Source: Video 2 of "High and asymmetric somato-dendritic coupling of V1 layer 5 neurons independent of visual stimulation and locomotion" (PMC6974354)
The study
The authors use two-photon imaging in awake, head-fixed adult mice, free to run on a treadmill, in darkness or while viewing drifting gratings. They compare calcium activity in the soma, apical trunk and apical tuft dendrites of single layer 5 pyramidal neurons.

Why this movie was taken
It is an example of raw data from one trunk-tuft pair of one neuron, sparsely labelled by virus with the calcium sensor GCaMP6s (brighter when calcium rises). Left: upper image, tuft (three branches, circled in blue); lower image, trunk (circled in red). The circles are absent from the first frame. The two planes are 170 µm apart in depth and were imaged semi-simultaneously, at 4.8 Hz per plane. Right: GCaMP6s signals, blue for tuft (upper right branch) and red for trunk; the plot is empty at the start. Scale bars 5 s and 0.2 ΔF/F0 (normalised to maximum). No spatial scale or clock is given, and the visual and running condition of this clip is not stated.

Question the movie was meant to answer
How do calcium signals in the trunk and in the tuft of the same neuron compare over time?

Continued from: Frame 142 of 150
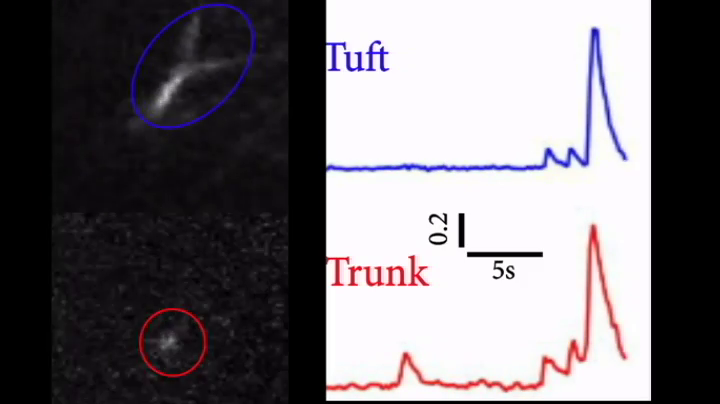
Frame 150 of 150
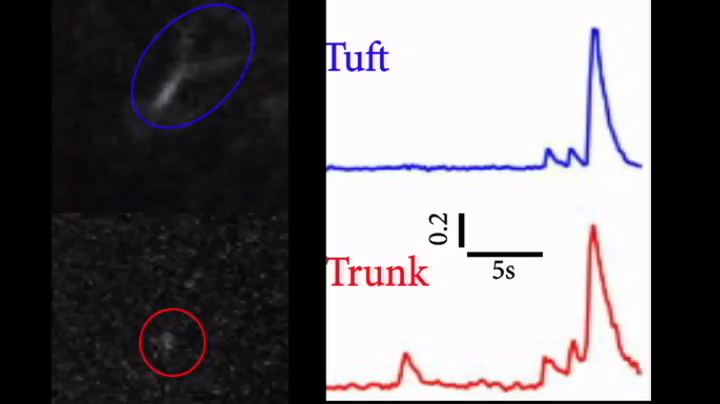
The neuron ends the clip with its thin tuft branches back at rest and its trunk still clearing the last of the large calcium load. Over about 1 s, the plotted tuft branch eases from about 0.06 to about 0.01 above baseline, while trunk GCaMP6s falls in small uneven steps to just under 0.1 as its cross-section sinks toward the noise. The steps resemble its resting flicker, so they need no new spikes. The upward and sideways branches match their early resting brightness, but the segment below the fork is still about 30% above its own, so a little calcium probably lingers there too. Clearance thus seems slowest in the thicker dendrites, trunk included, as less membrane per volume would predict.

Across the clip, every clear tuft event came with a trunk event, but the trunk also had one small event that barely reached the tuft. Back-propagating spikes that often, but not always, invade the tuft would explain this, with tuft input or a dendritic calcium spike possibly adding to the largest event. Four events in one neuron cannot separate these mechanisms, and weak tuft-only signals could have been missed.

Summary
Somatic spikes can travel up a layer 5 neuron's apical trunk, while input to its tuft can add local or tree-wide calcium entry. GCaMP6s reports the calcium, not the spikes or voltage. By the plot's scale bar, the clip covers about 21 s. The neuron stayed quiet until just before 5 s, when trunk signal rose to about 0.2; the plotted tuft branch hardly responded (about 0.01), although the segment below the fork brightened by about 20%. The trunk recovered over about 1 s. It then stayed near rest until about 14.4 s, when trunk and tuft rose together (trunk 0.16, tuft 0.11). A second shared event began near 16 s (trunk 0.26, tuft 0.11). A much larger one began near 17.3 s, lighting all three tuft branches and a small spot beside the trunk; trunk reached just below 1 and tuft about 0.8. Calcium then fell in both, faster in the tuft, whose thin branches were at rest by the end while the segment below the fork and the trunk were still slightly raised. Spike bursts invading the tuft, perhaps aided by tuft input, probably explain this.

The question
Trunk and tuft calcium are strongly but not perfectly coupled in this neuron. All three clear tuft events coincided with trunk events, with onsets within about one sample (frames 105–106, 117, 125–127), and no tuft-only event appeared in the outlined branches, though a thin process of unknown origin lit briefly inside the outline (frames 27–31). The trunk, however, had one event that barely reached the tuft (frames 39–64). Relative tuft size also varied, from almost nothing in that event, to about 0.4–0.7 of the trunk signal in the small shared events, to about 0.85 in the largest, and the tuft decayed faster (frames 106–111 and 132–150). The one-sample trunk leads are probably a sampling offset between planes. The movie answers the comparison partly: it shows four events in one neuron, with one plotted branch, noisy trunk images and an unseen soma.

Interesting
1. Similar trunk rises, about 0.16–0.2, occurred with clear tuft calcium and with almost none. In the latter, the weak signal stayed below the fork, as if spikes faded along the path; variable spike invasion of tuft branches is known from other work (PMC13050696). Tuft input or dendritic excitability may gate invasion. The mismatch is fairly clear, the mechanism is not. Simultaneous somatic recording and tuft voltage imaging, with tuft input silenced, would test it.

2. The largest event came last in a cluster of three shared events with onsets about 1.3–1.6 s apart, and raised the tuft disproportionately. This could reflect a dendritic calcium spike or growing network drive. Confidence is low, because GCaMP6s is nonlinear and each trace is normalised. A more linear indicator, somatic spike counts and local calcium-channel block would help.

3. The tuft lost half its large signal in roughly 0.6–0.8 s, the trunk in about 1 s, and within the tuft the thicker-looking segment recovered last. Thin branches may extrude calcium faster, or late spikes may have sustained the trunk. Confidence in the difference is moderate, since movement and trunk noise contribute. A red structural marker, evoked bursts with known spike timing, and pump inhibitors could separate these.

